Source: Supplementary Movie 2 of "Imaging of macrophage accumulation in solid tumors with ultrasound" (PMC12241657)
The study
The authors let macrophages take up lipid-shelled, gas-filled microbubbles (the contrast agent Definity) by phagocytosis, and test whether the labelled cells can be imaged with ultrasound.

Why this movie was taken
It is part of the optical description of microbubbles under ultrasound. RAW264.7 mouse macrophages carrying microbubbles (MB-MΦ), or free microbubbles (MB), were placed in a microfluidic channel and exposed to 0.5 MHz ultrasound at a mechanical index of 0.21. They were filmed through a 60x objective at 5 million frames/s (0.2 µs per frame). Images are greyscale, with no fluorescent marker stated. The two image panels are unlabelled; the upper one is probably the phagocytosed case and the lower one the free microbubble. The graphs on the right fill in as the movie plays: upper, diameter 2R(t) in µm; lower, an axis labelled ΔR/R0, with traces starting near 1; black is MB, red is MB-MΦ. The time axis covers about 51 µs. No scale bar.

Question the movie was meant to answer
How does the size of a microbubble change over time under ultrasound, and does this differ between a microbubble inside a macrophage and a free one?

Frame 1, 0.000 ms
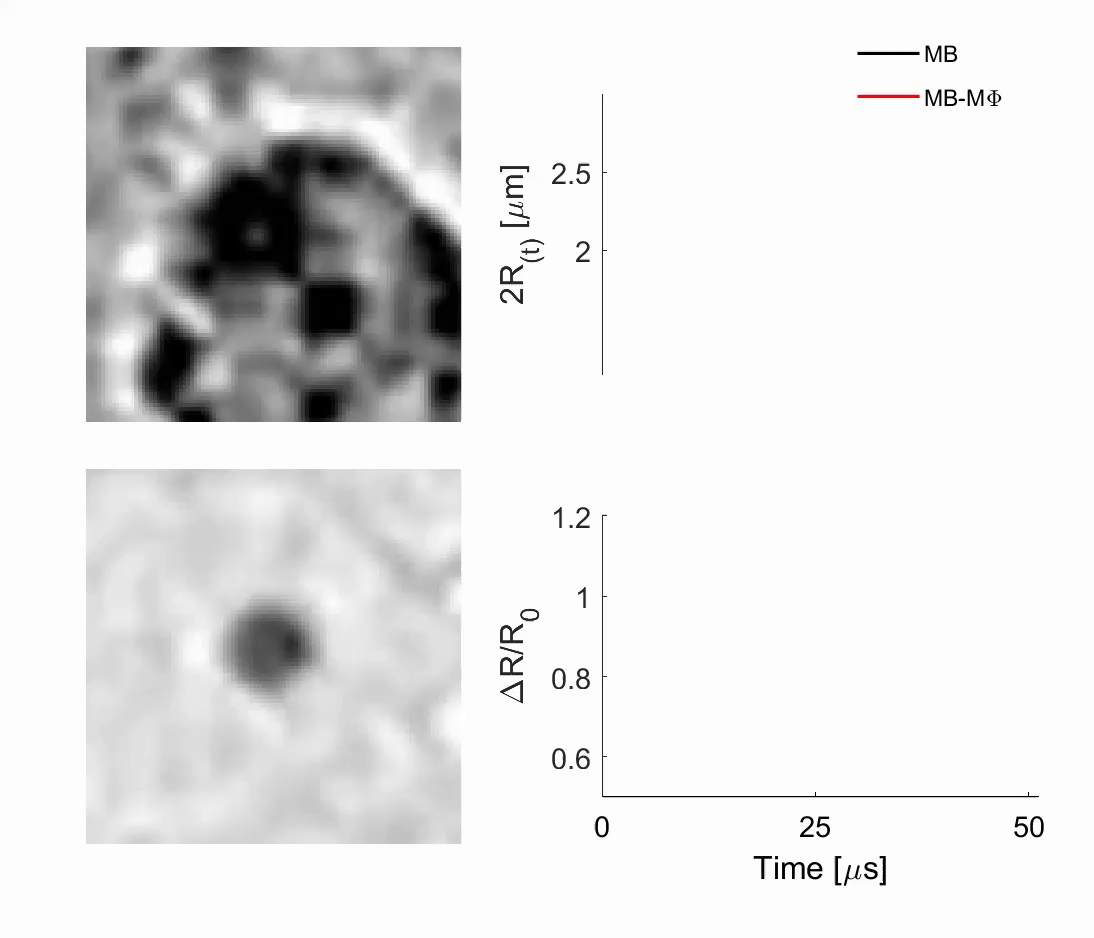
A macrophage that has swallowed a gas bubble becomes a cell with a compressible core, and this movie compares how such a bubble and a free one respond to sound. Definity bubbles hold perfluorocarbon gas inside a thin lipid shell. Macrophages engulf particles by wrapping them in actin-driven membrane and sealing them into phagosomes, which takes minutes, so over 51 µs the cell can only respond passively, as a viscoelastic material. Gas expands when pressure falls and shrinks when it rises. At 0.5 MHz each cycle lasts 2 µs, about ten frames, so the oscillation can be followed. The test is whether the phagosome membrane, crowded cytoplasm and cortex damp motion that water would allow.

At this point uptake is already complete and no response has been plotted. The probable macrophage shows a curved, bright-rimmed margin enclosing mottled cytoplasm, with a large, round dark body near that edge that is probably the phagocytosed bubble, since gas refracts light strongly away from the objective. The smaller dark bodies could be other bubbles, vesicles or dense granules; without a marker I cannot tell. The free bubble lies alone and nearly round in clear medium, with no cell around it. A single frame cannot show whether either bubble is already moving.

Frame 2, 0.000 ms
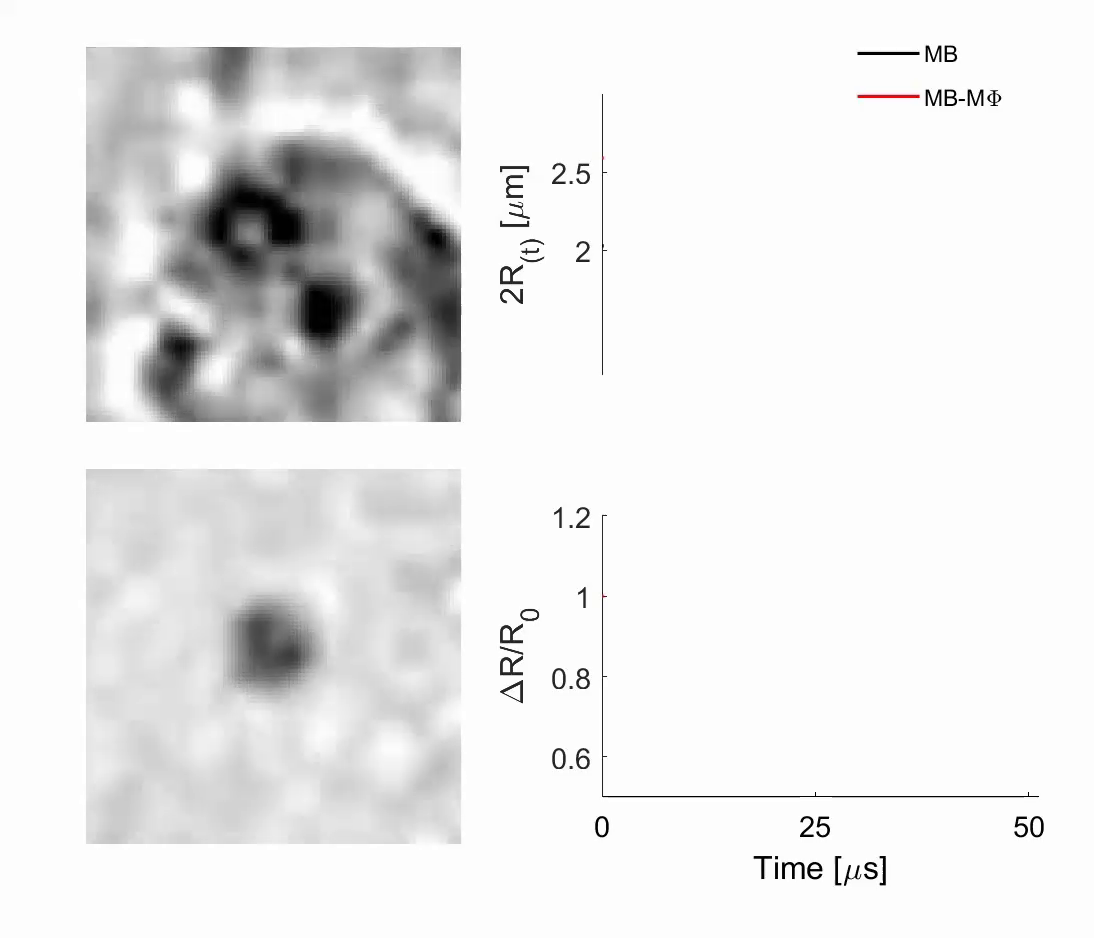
The two bubbles now have a starting size, but neither shows a response to sound yet. The first plotted points put the bubble in the macrophage at about 2.6 µm across and the free one at about 2.0 µm, both normalised to 1, so the lower axis is effectively R/R0. The engulfed bubble therefore holds roughly twice the gas volume, and a later difference in motion could reflect size as well as the cell. From bubble physics, both should resonate at several megahertz, so at 0.5 MHz they are driven well below resonance. Gas stiffness, surface tension and shell elasticity, plus any stiffness the cell adds, should then largely set the swing.

The large body beneath the cell margin now resolves into a dark ring with a pale centre, as expected of a refracting gas sphere, which strengthens its identification as the bubble. Contrast shifted throughout that panel, so its apparent shrinkage is not evidence of compression.

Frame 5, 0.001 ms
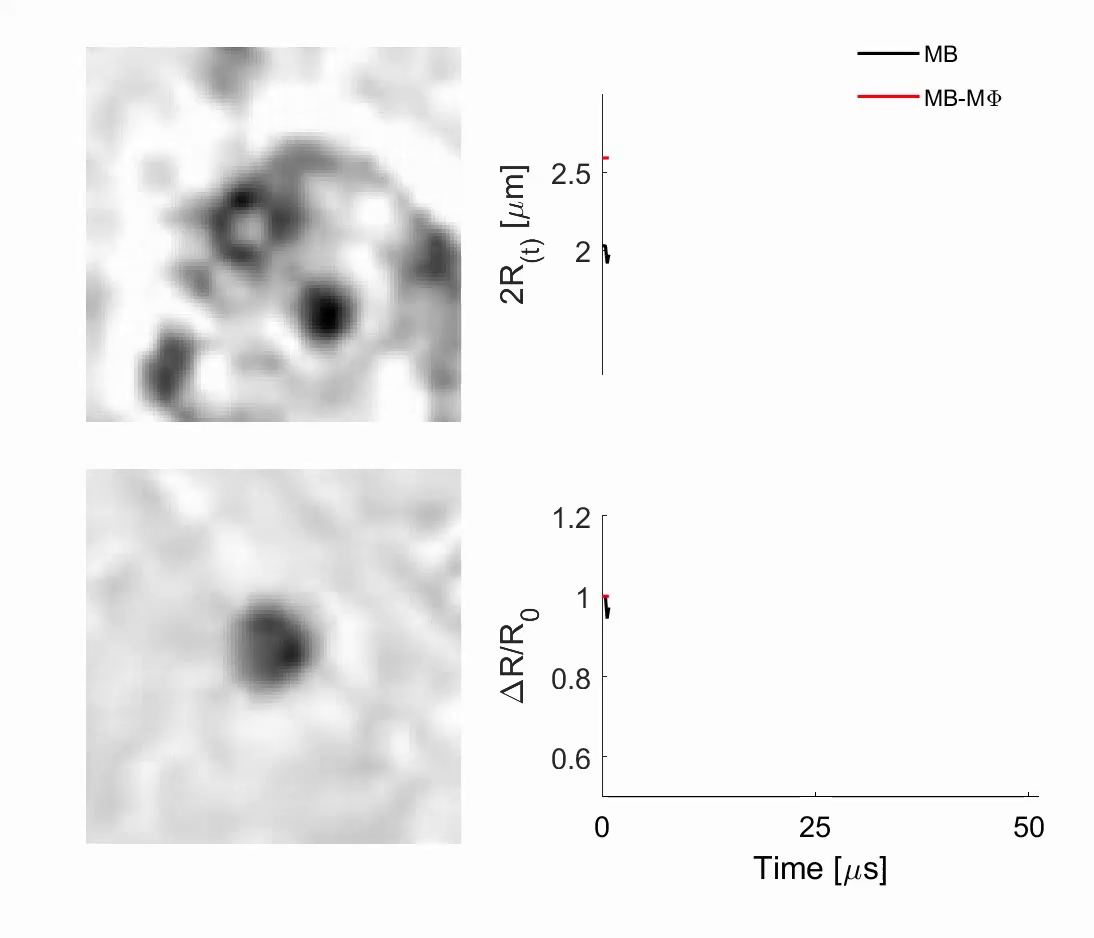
The free bubble may be starting to respond while the bubble in the macrophage holds steady, but this is too brief to show that the cell restrains it. The MB trace dips from about 2.03 to 1.93 µm, roughly 0.95 of its starting size, then turns slightly upward; MB-MΦ stays flat near 2.6 µm. A 5% drop in diameter means about 14% less gas volume, plausible for the start of a compression phase. But 0.1 µm is below the optical resolution, and less than one 2 µs cycle has passed, so measurement noise could explain the dip. Wave arrival may also differ if the two were recorded separately.

The macrophage margin and inclusions hold their positions, so no cell deformation is visible. The compact dark body beside the ring now looks round and resembles the free bubble, so it may be a second, smaller phagocytosed bubble. If the panels share a scale, the ring fits the plotted 2.6 µm better.

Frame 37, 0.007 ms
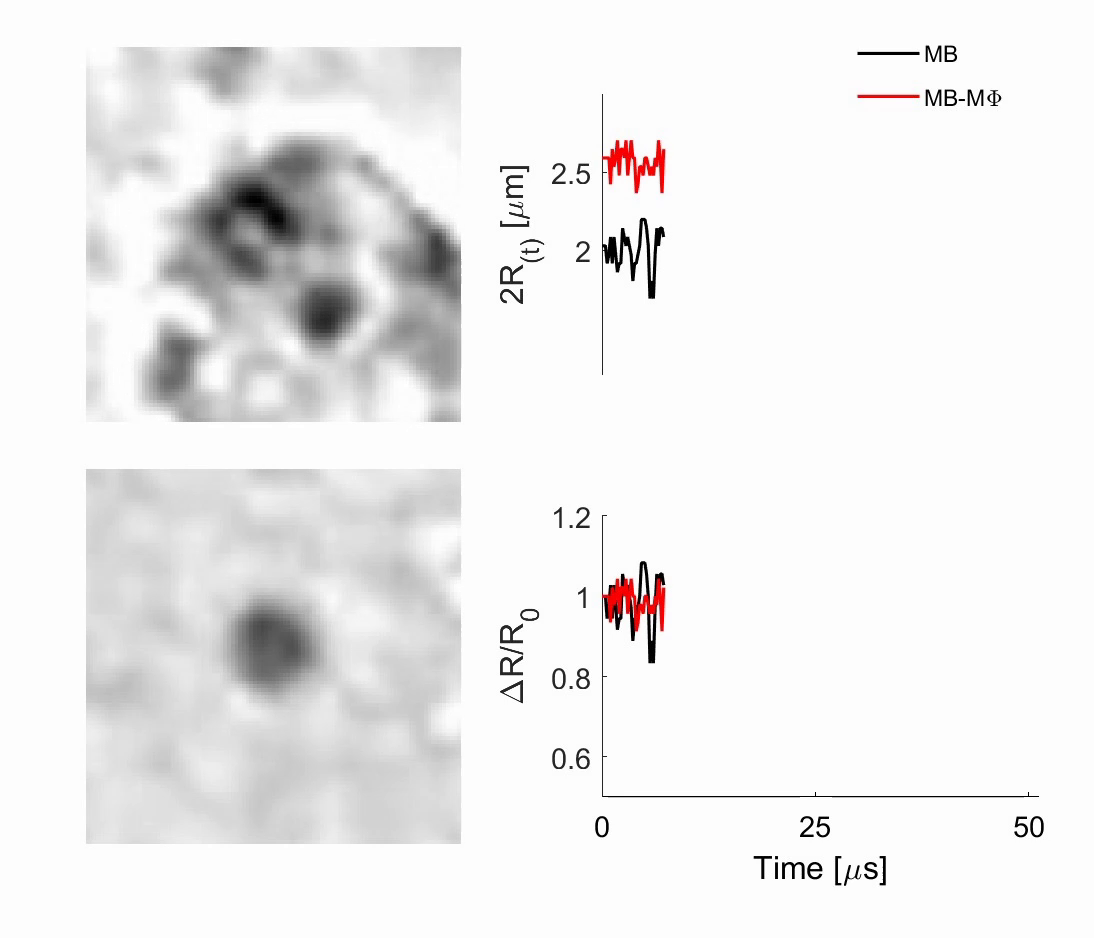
The free bubble is now following the sound wave, while the bubble inside the macrophage shows no clear rhythm. MB troughs fall near 1.8, 3.6 and 5.8 µs, roughly one per 2 µs cycle, and deepen from about 1.87 to 1.70 µm, with intervening peaks reaching about 2.2 µm. A growing swing at the drive period suggests that the ultrasound pulse is still building up. The deepest trough, about 0.83 of starting diameter, means over 40% less gas volume. Compression exceeds expansion so far, which may reflect buckling of the lipid shell, though few cycles have passed.

MB-MΦ fluctuates between about 0.91 and 1.04 of its starting size without matching that period, so I read this mostly as measurement noise. Restraint by cytoplasm and cortex would fit, but so would larger bubble size or later wave arrival. The macrophage margin and inclusions stay in place. The free bubble's first dip, which I called a possible response, now looks like noise too.

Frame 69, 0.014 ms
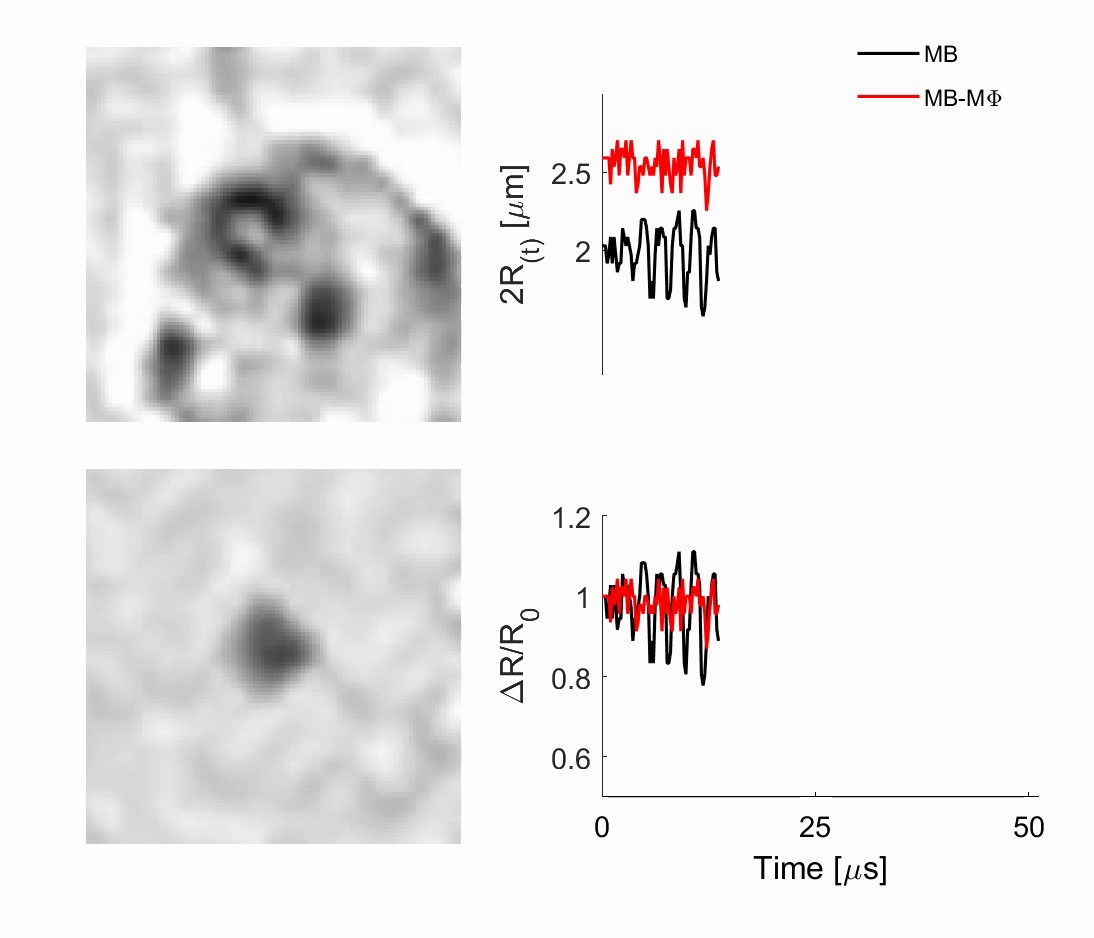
The free bubble is now locked to the ultrasound and swinging harder, and the bubble in the macrophage has begun to answer too, although its plotted diameter hardly shows it. MB troughs near 7.8, 9.8 and 11.8 µs keep the 2 µs drive period and deepen to about 1.6 µm, or 0.78 of starting diameter, which means roughly half the gas volume is lost. Peaks reach only about 1.11. An MI of 0.21 at 0.5 MHz implies about 150 kPa, and simple gas compression at that pressure would give a similar shrinkage, so the lipid shell probably resists compression weakly. The smaller expansion keeps shell buckling plausible, with surface tension and shell stretching limiting growth.

MB-MΦ stays mostly within its earlier scatter until a dip to about 0.88 near 12 µs. The engulfed bubble itself, however, already pulses: the pale centre of its ring darkens once per cycle, near 8, 10 and 12 µs, as expected when a refracting gas sphere shrinks. Its early motion is therefore real but too small for the diameter measurement. The macrophage margin and other inclusions hold position, so the cell shows no visible strain.

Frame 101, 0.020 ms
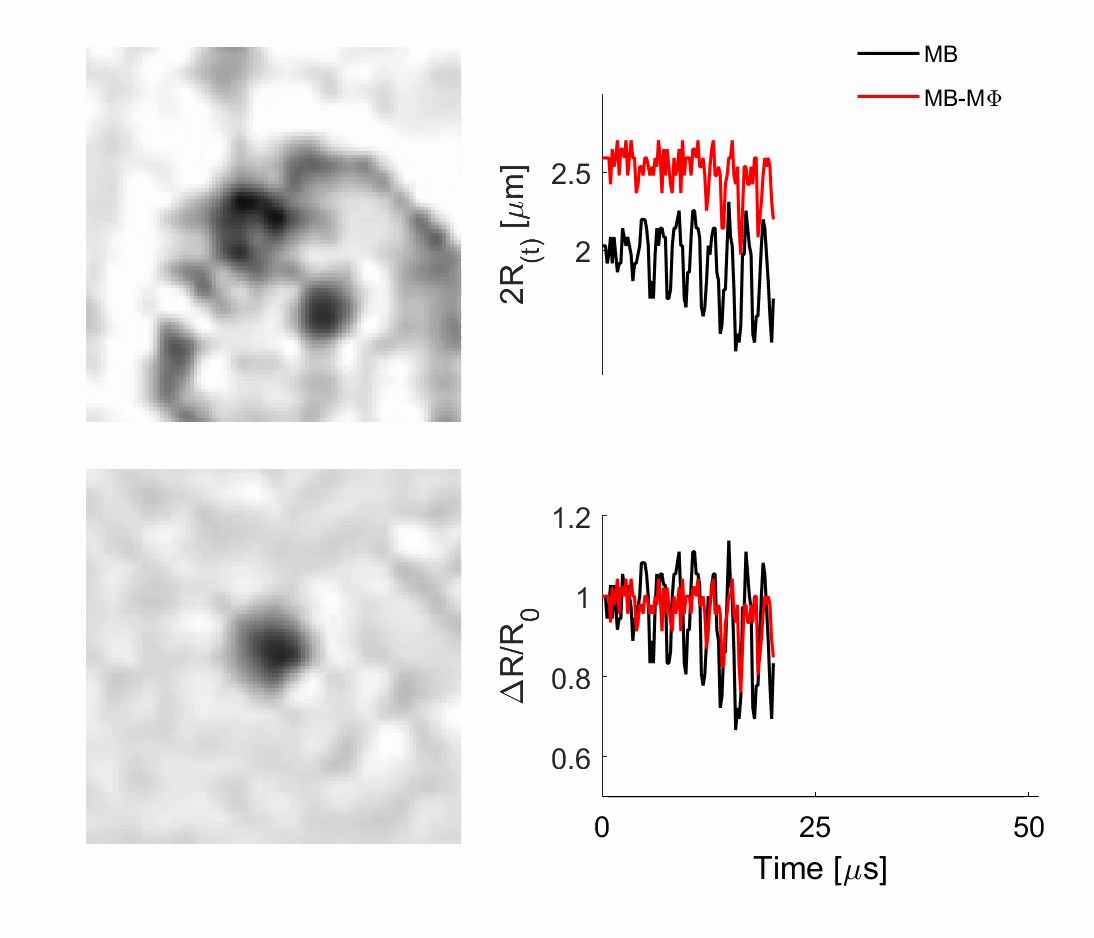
The bubble inside the macrophage now pulsates with the ultrasound clearly enough to show in its diameter, so the cell reduces its motion at most rather than preventing it. The dip near 12 µs recurs around 14, 16 and 18 µs, in step with the darkening of the ring's centre, which confirms that the ring is the tracked bubble. MB-MΦ bottoms at about 0.76 of starting diameter (roughly 55% of gas volume lost), against 0.67–0.71 for the free bubble over its last few cycles (up to about 70%).

The engulfed bubble's peaks barely pass 1.04, while the free one reaches 1.13. This compression-dominated motion would fit a buckling lipid shell, with surrounding cytoplasm and membrane perhaps opposing expansion. Because the ring was already pulsing before the plotted diameter moved, the rise is better read as growing drive on a weakly responding bubble than as a pressure threshold being crossed. Its larger size remains a confounder.

The margin holds position, so strain probably stays local. The round body beside the ring does not alternate in size with the drive, weakening my suggestion that it is a second bubble.

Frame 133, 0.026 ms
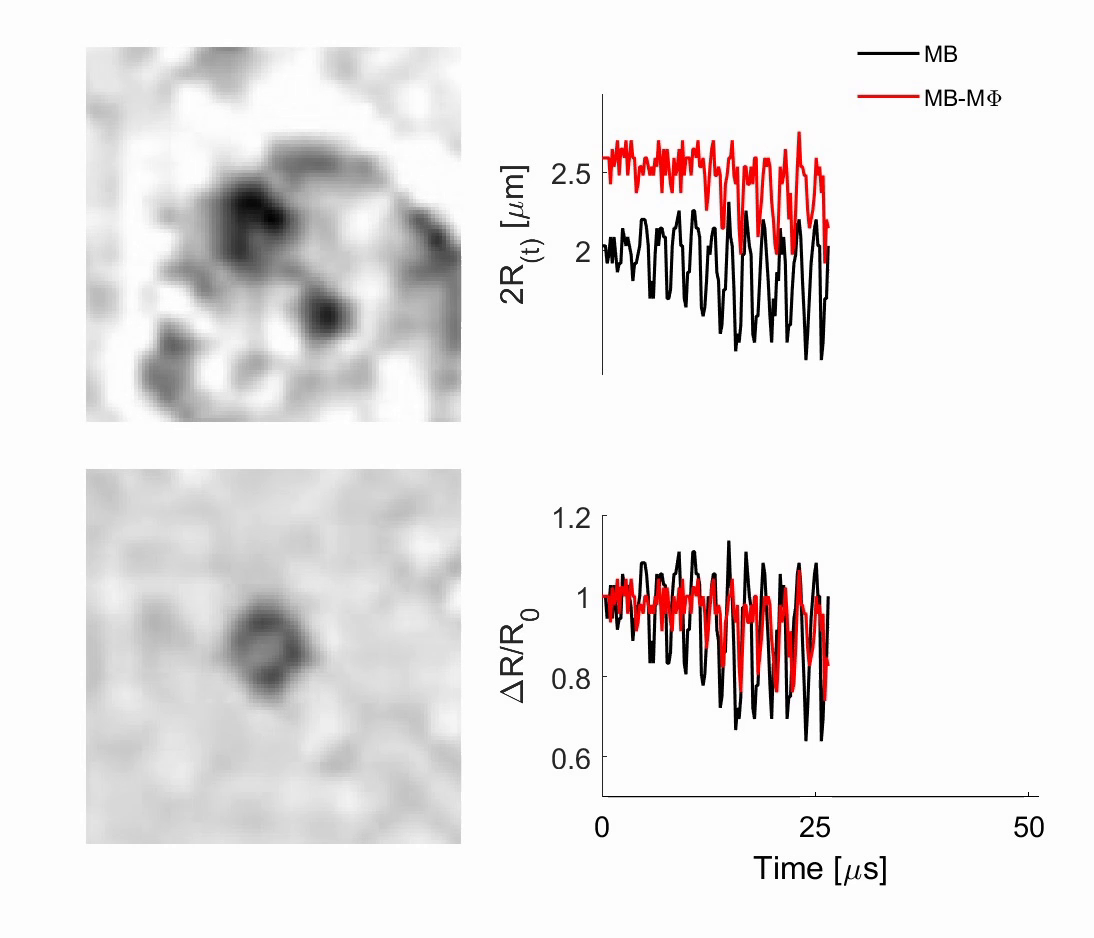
Both bubbles now pulsate repeatedly and recover between compressions, and the bubble inside the macrophage still moves less. MB-MΦ falls to about 0.76, 0.76, 0.82 and 0.74 of its starting diameter in successive cycles, against about 0.64 in the free bubble's last two, which have deepened slightly further; the deepest troughs mean gas-volume losses of roughly 60% and 74%. Each bubble returns close to its starting size, so neither shows obvious lasting gas loss.

The engulfed bubble runs about 0.35 µs behind the free one. Viscous drag from cytoplasm could cause this, but so could unequal timing if the recordings were separate.

One engulfed-bubble peak reaches about 1.06, so the cell permits some expansion. Its pale-centred ring tends to close near troughs and reopen near peaks. The neighbouring round body does not share this rhythm: any change in its diameter at the drive period is about 2% and within noise, so it is more likely a vesicle or dense granule than a second gas bubble. It has instead become slowly smaller, by roughly a tenth since the start, perhaps because it is being shifted out of focus. The cell margin shows no matching pulsation.

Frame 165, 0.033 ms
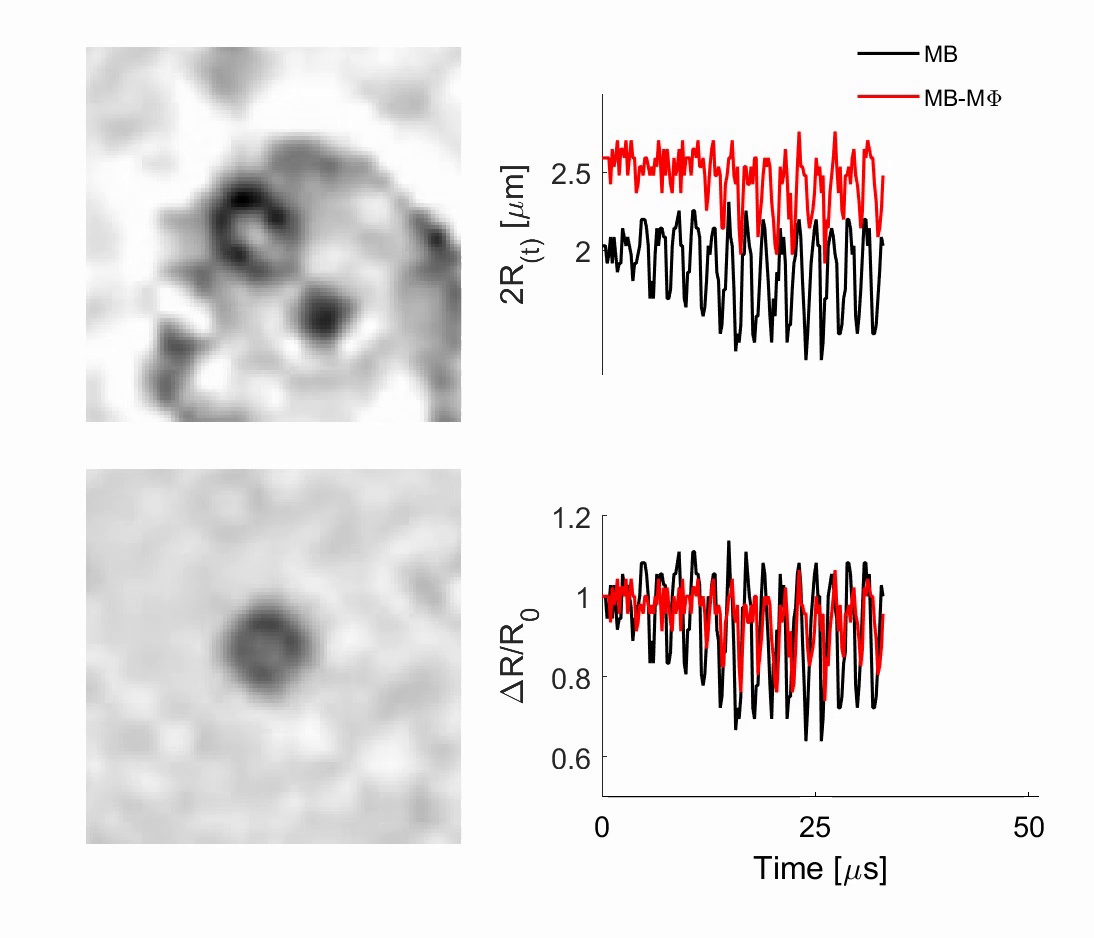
Both bubbles still follow the ultrasound, but their compressions have eased together, probably because the driving pressure has dropped for these cycles. The free bubble's last three troughs reach about 0.72 of its starting diameter, against 0.64 just before, while MB-MΦ bottoms near 0.81–0.86 after 0.74. The deepest recent compressions therefore remove about 60% and 45% of the gas volume. Stiffening of the cytoplasm would not explain a matching change in a bubble with no cell around it, although cycle-to-cycle scatter could contribute.

The bubble in the macrophage still lags, by about 0.4 µs: near 32 µs the free bubble is at its trough while the engulfed one is still shrinking. Sound travels about 0.6 mm in that time, and the movie's legend calls the free bubble nearby, so unequal wave arrival would need separately timed recordings. Viscous drag is therefore the more likely cause.

Peaks near 1.08 and 1.04–1.06 argue against lasting gas loss. The engulfed bubble's ring has reopened and the cell margin stays in place, so the macrophage shows no visible rupture. Its round neighbour still shows no rhythm.

